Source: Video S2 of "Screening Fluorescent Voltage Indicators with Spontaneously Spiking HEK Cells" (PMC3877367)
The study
The authors made a clonal HEK 293 line stably expressing the sodium channel NaV1.3 and the inward rectifier potassium channel KIR2.1, without fluorescent markers. They characterise its electrical behaviour by patch clamp and dye imaging, and test it as a platform for comparing voltage-sensitive dyes and proteins.

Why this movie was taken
It is part of the low-magnification mapping of electrical activity across a monolayer of these cells. The cells are stained with the voltage-sensitive dye VF2.1.Cl (488 nm excitation, emission above 510 nm) and imaged by wide-field epifluorescence through a 4x objective at room temperature. Single greyscale panel: the time-averaged fluorescence has been subtracted from each frame and contrast scaled, so brightness shows change in fluorescence (brighter = more depolarised), not cell shape. Field of view 6 x 6 mm (about 47 µm per pixel in this 128-pixel file, if uncropped). Recorded at 100 Hz; playback is slowed 5-fold. No clock or scale bar is printed.

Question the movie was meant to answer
How is membrane voltage activity organised in space and time across the monolayer?

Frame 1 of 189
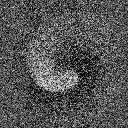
The monolayer is a sheet of engineered HEK cells, and a broad group of neighbours is depolarised together while the cells flanking them sit nearer rest. KIR2.1 holds each cell at a negative potential close to the potassium equilibrium. When a cell is depolarised past threshold, NaV1.3 opens and sodium entry drives a spike; the sodium channels then inactivate, KIR2.1 current helps restore rest, and the cell stays refractory until NaV1.3 recovers. HEK cells are known to couple through endogenous gap junctions, so current from a firing cell can probably bring its neighbours to threshold. VF2.1.Cl sits in the membrane and brightens as depolarisation weakens electron-transfer quenching. The movie asks whether firing is scattered, synchronous or travelling.

Activity is already under way: the depolarised cells form a curved band about a millimetre wide, many cells across, hooking round to end abruptly near the middle of the field. Such order argues against independent firing. The free end hints at a wave circling its own tip, but one frame cannot show movement or direction. Darker cells beside the band are below their own time average, consistent with rest or recovery. The fine grain is noise, not single cells, and weak signal toward the margins need not mean silent cells.

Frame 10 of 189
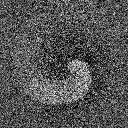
The depolarisation is travelling and its free end is turning, so the monolayer is carrying a rotating wave, as the hooked shape suggested. The tip has swung counterclockwise into cells that were dark before, while the lower front has recruited cells about 0.6 mm further out. If file frames match the 100 Hz recording, that took 90 ms, giving roughly 7 mm/s. This fits current passing directly between coupled cells; waves carried by potassium diffusing outside cells, as in spreading depression, move at millimetres per minute.

The leading edge is sharp and the rear fades gradually, as expected if NaV1.3 drives a fast upstroke and KIR2.1 restores rest more slowly. Cells on the inner left that were depolarised have now dimmed, while the older arm spreads outward and weakens. The tip is probably curling around cells still recovering, and can advance only where enough NaV1.3 is available again. A full turn has not yet been seen.

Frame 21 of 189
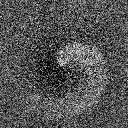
The rotating wave keeps re-exciting the sheet. Its tip has turned a little more than another quarter counterclockwise and now heads down into the inner-left cells, while the arm behind it arches over the top and down the right side. At that pace a full turn would take roughly 0.4 s, though none is complete yet. The upper and right-hand fronts advanced about 0.8-0.9 mm in 110 ms, a little over 7 mm/s, so conduction looks fairly steady.

Cells below the pivot that were depolarised have repolarised, leaving a dark pool inside the curl. Cells stay above half of their fluorescence swing for about 140 ms, which at this speed gives the wave its band about a millimetre broad. The darkest cells lie just ahead of the tip, so they are probably the most rested, with NaV1.3 largely recovered and ready to fire next. The tip may pivot around cells it depolarises too weakly to fire, or around a gap in the sheet; mean subtraction would hide such a gap.

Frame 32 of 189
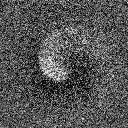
The inner-left cells have now fired. These were the darkest cells ahead of the tip, so the idea that they were rested and ready to be recruited holds up. The tip swept down through them without a break and has begun to curl beneath the pivot, a little over another quarter turn in about 110 ms, consistent with the estimated period near 0.4 s. The upper front moved out roughly 0.8-0.9 mm, so conduction stays a little over 7 mm/s.

Behind the wave, inner-right cells that were depolarised have repolarised, consistent with a depolarised phase of about 140 ms. KIR2.1 probably holds them near rest while their NaV1.3 recovers in time for the returning tip. Recovery within one rotation is what would let the circuit sustain itself without an external stimulus.

The newly fired cells near the tip are brightest. The outer arm has spread and faded, but weaker signal toward the margins could contribute, so this is not proof of smaller spikes.

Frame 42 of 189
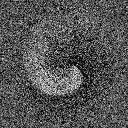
The tip has curled beneath the pivot and is now turning up into the inner-right cells, which were depolarised earlier and had returned to rest by the last note. These cells have therefore recovered enough NaV1.3 to fire again. The pose of the first frame came back about 0.38-0.39 s after it, so the wave has now made slightly more than one full rotation, close to the 0.4 s estimate. The same cells are being re-excited with no pause or separate starting site visible, as expected of self-sustaining re-entry.

The left and lower fronts each recruited 0.7-0.8 mm of new cells in 100 ms, so conduction is still a little over 7 mm/s in these directions. Similar speeds suggest that coupling and excitability are fairly even across this part of the sheet.

Cells in the upper arch and above the curl have repolarised. The darkest cells again border the advancing tip, probably the longest rested and next to fire.

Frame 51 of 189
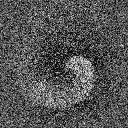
The wave has started a second lap. Its tip, having re-entered the inner-right cells, has turned up and is hooking leftward over the pivot, roughly another fifth to a quarter turn in 90 ms. The sequence from one turn earlier repeats: counterclockwise advance of the tip, lower front pushing outward, inner-left cells dimming. That supports a stable re-entrant circuit with a period near 0.4 s.

The lower front recruited about 0.6 mm of new cells, still near 7 mm/s, while cells next to the tip were recruited slightly more slowly, at 5-6 mm/s. If real, this fits a strongly curved front, where few firing cells must charge many resting neighbours. Speed times period puts successive arms about 3 mm apart, so this field can hold little more than one arm at a time.

Inside the curl, cells that were depolarised have repolarised, probably with KIR2.1 completing the return to rest. The cells above and left of the tip are dark, apparently back near rest and next in its path.

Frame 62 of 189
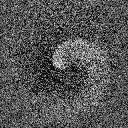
The second lap is retracing the first: about 0.39 s after it last did so, the wave passed through the same pose and has since gone slightly further, with its tip heading down toward the inner-left cells and its arm arching over the top and down the right. That is stronger evidence for the period than summing quarter turns, and the pivot has stayed in place to within the width of a few cells.

The tip advanced unevenly. Its left-facing edge hardly moved for the first 30 ms or so, then recruited cells leftward over the pivot at 7-8 mm/s and hooked downward, while the upper front moved steadily outward. The tip probably lagged because few firing cells next to the pivot were charging many neighbours, some with NaV1.3 still recovering, and sped up among cells farther out, which it reached with a broader front.

Inner-right cells that were depolarised 110 ms ago are dark again, so repolarisation still clears the path. The lower arm has moved outward and faded into a diffuse glow, with its rear cells repolarised.

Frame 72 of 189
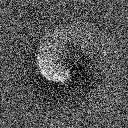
The second lap continues: the inner-left cells have fired again and the tip is starting to curl beneath the pivot, the stage reached about 0.4 s earlier, with newly fired cells near the tip again the brightest. The left flank recruited cells steadily at roughly 7 mm/s and the downward front at about 6 mm/s.

Spread was not equal around the tip. Its inner edge hardly moved toward the inner-right cells for about 80 ms, then began to edge into them, although these dark neighbours bordered strongly depolarised cells throughout. They fired earlier in this lap, so their membrane has probably repolarised while too much NaV1.3 is still inactivated; weak current from the narrow tip could also hold it back. The earlier notes' reading of the darkest cells as the most rested is therefore too simple: the dye reports voltage, not channel recovery.

This delay probably forces the wave to go around rather than straight across. Meanwhile, cells above the pivot and along the inner right are repolarising, and the outer arm has faded.

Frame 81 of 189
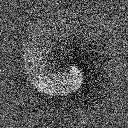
The inner-right cells that held the wave back in the last interval are now firing, so the second lap is nearly closed. The tip crossed beneath the pivot and recruited about 0.6 mm of these cells in 90 ms, near 7 mm/s. It ran mainly sideways at first, then hooked upward over the last 20-30 ms. Its pose is close to that seen about 0.39 s earlier, so the period is holding. The earlier delay was temporary, which argues against permanently unexcitable cells; it could be NaV1.3 still recovering, or too little current until the tip had grown.

The downward and left-hand fronts each advanced about 0.7 mm, so conduction remains fairly even. Inner-left cells have largely repolarised, opening a dark pocket within the curl. Cells around the pivot stayed dim beside strongly depolarised neighbours; they may be refractory, or too heavily loaded by resting neighbours to fire fully, and the dye cannot distinguish these.

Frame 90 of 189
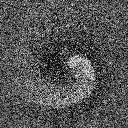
The wave is starting a third lap: it has re-excited the inner-right cells and now hooks over the pivot, close to its pose about 0.39 s earlier. Re-entry is therefore repeating with little obvious drift of the pivot.

Recruitment is uneven around the tip. The downward and right-hand fronts gained nearly 0.6 mm in 90 ms (6-7 mm/s), but the tip's inner, left-facing edge barely moved over the last 60 ms. The tip therefore broadened first and leaned leftward only slightly, late on. The inner-left cells it faces fired up to 300 ms or so ago and are dark again, so they have repolarised but may still have too much inactivated NaV1.3.

The tip stalled similarly beneath the pivot when it faced the inner-right cells. Both times the edge stopped at the pivot itself, to within about a cell or two, so the two stalls mark one place approached from opposite sides. A short line of cells that conducts poorly would do this, and so would a wave turning steadily in an even sheet, where cells on the far side fire only when the tip has gone round.

Cells along the left flank have faded, so the dark pocket inside the curl has widened.

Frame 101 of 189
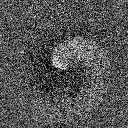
The inner-left cells that resisted the tip in the last interval are now being re-excited, so their refusal to fire was temporary. The same cells, dark throughout, failed to follow their depolarised neighbours and then did. Either slow NaV1.3 recovery or the growing current from the broadening tip could explain the change, and the dye reports neither.

The left-facing edge stayed at the pivot for about 30 ms, then ran leftward at 7-8 mm/s and hooked down into these cells over the last 40 ms. This hold followed by normal speed came at the same stage of the second lap, so noise is an unlikely explanation. The upper and right-hand fronts meanwhile recruited cells at roughly 7-8 mm/s.

The wave's pose closely matches that seen about 0.39 s earlier, so re-entry holds into this third lap. Cells along the inner right and below the pivot have largely repolarised, widening the dark pool ahead of the tip, while the lower arm has faded to a diffuse glow as it moves outward.

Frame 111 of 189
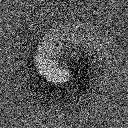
The inner-left cells have fired on this third lap, and the tip again waits at the inner-right cells, as it did about 0.39 s earlier. The tip's inner edge hardly moved for roughly 80 ms, then began to edge toward them in the last 20 ms. These neighbours stayed dark beside strongly depolarised cells, so they have repolarised but may still lack enough available NaV1.3, or receive too little current from the curved tip. The recurrence at the same phase shows that the hold belongs to the rotation, but not which of these causes it.

Elsewhere recruitment never paused: the left front advanced about 0.8-0.9 mm and the downward front about 0.6 mm in 100 ms. Cells over the pivot and along the inner right have repolarised, enlarging the dark pocket.

Cells along the left front fired just as recently as those at the tip, yet look dimmer higher up the arm. Time since firing therefore cannot fully explain the bright tip; uneven illumination or staining could contribute.

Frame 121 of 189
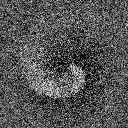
The inner-right cells are firing again, closing the third lap at the stage reached about 0.39 s earlier. The tip recruited these cells sideways at a steady 7 mm/s or so throughout, but began turning up around the pivot only over the last 40-50 ms, at 5-6 mm/s. So the cells to its side could fire before those directly inside the turn. The latter are probably the last to regain enough NaV1.3, or receive too little current from the curved edge.

The downward and left fronts each gained about 0.7-0.8 mm. Cells where the tip stood 100 ms ago have dimmed, leaving the band hollow behind it; repolarisation, probably completed by KIR2.1, leaves roughly 250 ms for recovery before the next visit.

The lower-left arm is now about as bright as the tip while the upper-left arm fades, so brightness follows position as well as the tip. This fits uneven staining or illumination, though real differences in depolarisation remain possible.

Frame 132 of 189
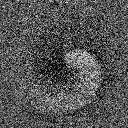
The wave is beginning a fourth lap: cells over the pivot and along the right have fired again, and its pose closely matches that seen about 0.39 s earlier. Re-entry therefore persists without obvious drift.

The tip again spread unequally. After little upward progress for about 20 ms, it recruited cells upward at roughly 7 mm/s, as the right-hand front did throughout, and so broadened into a blunt head. Its left-facing edge gained only about 0.2-0.3 mm in 110 ms, and then rested at the pivot. The inner-left cells it faces fired some 220 ms before the start of this interval and 330 ms before its end, whereas those above it had nearly a whole period to recover. If too little available NaV1.3 is what stops the tip, the functional refractory period outlasts the roughly 140 ms depolarised phase by well over 100 ms. Weak current from the curved edge remains an alternative.

Cells beneath the pivot have repolarised, joining the dark pocket. The lower arm, recently as bright as the tip, has dimmed while moving outward, again consistent with signal falling away from the centre.

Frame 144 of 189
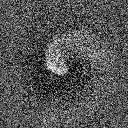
The inner-left cells that blocked the tip in the last interval are firing for the fourth time, so their block was again temporary. They had already looked repolarised while they refused to fire, so excitability, or the current reaching them, lags behind their voltage.

Recruitment was ordered by direction. The tip spread leftward almost at once, averaging 7-8 mm/s, because its hold at the pivot had already ended as this interval began. Its underside held still until roughly 40 ms in and then advanced downward at 5-6 mm/s. Both steps came at the same stage of the cycle as on earlier laps. The cells inside the turn may recover last, or receive too little current from the curved edge.

The upper front gained about 0.9 mm in 120 ms, while cells just over the pivot repolarised behind it. Cells throughout the central sheet have been firing every 0.386 s, with only a few milliseconds of variation, so each lap has followed the same timetable.

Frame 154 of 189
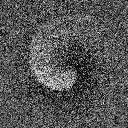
The wave has fired the inner-left cells and is starting to cross beneath the pivot on its fourth lap, again after a pause at the inner-right cells. The tip's inner edge held almost still for about 50 ms, then recruited roughly 0.3 mm of these neighbours in the next 50 ms. The release came some 0.39 s after the same step on the third lap, so it is locked to the rotation.

The waiting cells had last fired about 350 ms earlier and had long looked repolarised, yet they followed only when nearly a whole period had passed. That is what incomplete NaV1.3 recovery would give. Weak current from the sharply curved edge into many resting neighbours would look the same, because in a steady rotation every cell waits one period whatever the cause.

The left and downward fronts each gained 0.7-0.8 mm in 100 ms, so conduction is undiminished. Cells over the pivot and to its right have repolarised, while the upper arm has faded outward.

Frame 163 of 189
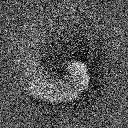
The inner-right cells are firing for the fourth time in the sheet's repeating cycle, and the wave has now turned upward around its pivot, having passed the stage where the third lap closed about 0.39 s earlier. The tip recruited these cells sideways at a steady 7 mm/s throughout, but gained almost nothing upward for the first 30 ms, then about 0.3-0.4 mm over the next 60 ms. The same delayed turn ended the third lap, so it is probably a real feature of the circuit rather than noise. Cells inside the turn probably need longer to charge, because a sharply curved edge shares its current among many resting neighbours, with incomplete NaV1.3 recovery adding to the delay.

Cells just behind the tip were depolarised 90 ms ago and have already dimmed, hollowing the curl. KIR2.1 probably helps complete this, and their resting neighbours may also pull them down through gap junctions. The downward front gained roughly 0.5-0.6 mm, so conduction holds, while the upper-left arm has moved outward and faded.

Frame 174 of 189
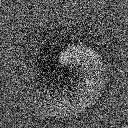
The wave has fired the cells over the pivot again and begun its fifth lap. It has passed the pose noted near the start of the fourth lap, which returned about 0.39 s after it was first seen. The period is unchanged from the first lap, so no outside stimulus seems needed.

The upward and right-hand fronts recruited cells steadily at 7-8 mm/s. The tip's left-facing edge gained almost nothing for about 60 ms, then roughly 0.3 mm in 50 ms, hooking over the pivot. Once released, those cells were recruited at nearly normal speed, so the circuit is slowed mainly by the wait beside the pivot. Just above the pivot, cells only 0.2 mm apart on either side of it fire almost 0.1 s apart, whereas 0.5 mm out the front covers the same distance in roughly a quarter of that time.

The cells facing the edge had fired more than 300 ms before and looked fully repolarised. Incomplete NaV1.3 recovery and weak current from the curved edge both remain possible.

Cells beneath the pivot have repolarised into one dark pocket, and the lower arm has faded outward.

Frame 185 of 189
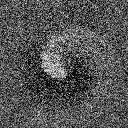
The inner-left cells have fired for the fifth time, and the wave has gone a little beyond the pose it held about 0.39 s earlier. With the pivot in the same place and the period unchanged, one self-sustaining rotating wave, not scattered or synchronous firing, organises this part of the sheet throughout.

The tip recruited cells leftward at a steady 7-8 mm/s and downward at 5-6 mm/s, its hold at the pivot having ended just before this interval. What did hold was the tip's inner flank: it lengthened downward but gained almost nothing toward the dark inner-right cells. Incomplete NaV1.3 recovery and weak current shared among many resting neighbours probably both block that shortcut, forcing the wave around the pivot.

Cells close to the right of the pivot have repolarised during this interval, while the upper front gained roughly 0.9 mm and the right-hand arm faded outward.

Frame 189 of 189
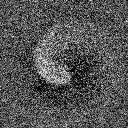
The wave is still circulating as the recording ends, with the tip starting to curl beneath the pivot on its fifth lap. In 40 ms the downward front recruited about 0.25 mm of cells and the left front about 0.3 mm, or roughly 6-8 mm/s, so conduction shows no sign of failing.

The tip's inner edge, which gained almost nothing in the last interval, crept perhaps 0.1 mm toward the inner-right cells along its lowest part. Higher up, cells behind the tip are repolarising and the dark pocket has spread leftward. The crossing therefore opens at the tip's leading end, where freshly depolarised cells can probably still supply current, while the flank behind it loses its drive.

Nearly five turns in 1.88 s answer the movie's question: a single re-entrant wave paces this area every 0.39 s. How it began, and whether NaV1.3 recovery or weak current from the curved tip chiefly sets its path, remain untested here.

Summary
The engineered HEK cells behave as one excitable sheet. NaV1.3 drives each spike, KIR2.1 helps restore rest, and current passing between cells, probably through gap junctions (HEK293 pairs couple through endogenous Cx43 and Cx45, PMC11346430), recruits neighbours. Depolarisation was already under way at the start as a curved band with a free end. Taking file frames as 10 ms each, that tip turned counterclockwise, completed its first lap in about 0.39 s, and made nearly five turns before the recording ended at 1.88 s. Cells across the central sheet fired every 0.386 s, varying by only a few milliseconds from lap to lap, and the pivot did not drift measurably. Away from the pivot, fronts recruited new cells at 7-7.5 mm/s. Each cell stayed above half of its fluorescence swing for about 140 ms and then declined slowly, leaving about 250 ms before the tip returned. The tip's inner edge stopped at the pivot on every lap, first on one side and then on the other, before the cells beyond it fired. Incomplete NaV1.3 recovery and weak current from the curved tip probably both forced the wave around. Nothing visible restarted it, as expected of self-sustaining re-entry.

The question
The movie clearly shows how activity is organised across the central monolayer: one rotating wave, rather than scattered or synchronous firing, repeatedly excites the same cells. Frames 1-39 show the first turn. The pose of frame 21 returns close to frames 60, 98, 137 and 175, and frame 189 shows the wave still turning. The answer is partial for the whole 6 mm field, because signal fades toward the margins and separate activity there could be missed. Rotation is one pattern among several: companion recordings show plane waves and a plane wave colliding with a spiral. The movie does not show how the wave began or whether gap junctions carry it; its speed only fits direct electrical coupling. In a related spiking HEK line, a gap junction blocker stopped spontaneous firing and its spread (PMC13710161).

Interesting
First, the tip's inner edge stalled at the pivot beside cells that already looked repolarised (frames 62-71, 85-93, 101-109). Excitability may recover later than voltage, or the curved edge may supply too little current; convex fronts slow in this way in models of heart tissue (PMC3817246). The stall is certain, its cause is not, because in a steady rotation every cell waits one period whatever holds it back. Paired stimuli at varied intervals would measure recovery; partial gap-junction block would test current supply.

Second, cells stayed depolarised for about 140 ms, although the line was given no calcium channel. Weak KIR2.1 current near the peak, persistent NaV1.3 current, coupling to neighbours or a small endogenous calcium current could prolong the spike; T-type CaV3.2 is found in a related spiking HEK line (PMC13710161). Comparing isolated cells with sheets under patch clamp, varying KIR2.1 block and blocking calcium channels would help separate these.

Third, the pivot barely moved over nearly five turns. The companion close-up of the centre, which turns the opposite way on screen and may be mirrored, shows a nearly continuous layer of cells there with only a few gaps one to a few cells wide. In it the cells on the two sides of a line about 0.1 mm long fire about a third of a cycle apart, and those along the line change little in fluorescence. The core is therefore probably a short line of blocked or poorly excited cells rather than a large hole. A small gap beside that line could still anchor it; restarting waves elsewhere would test this.

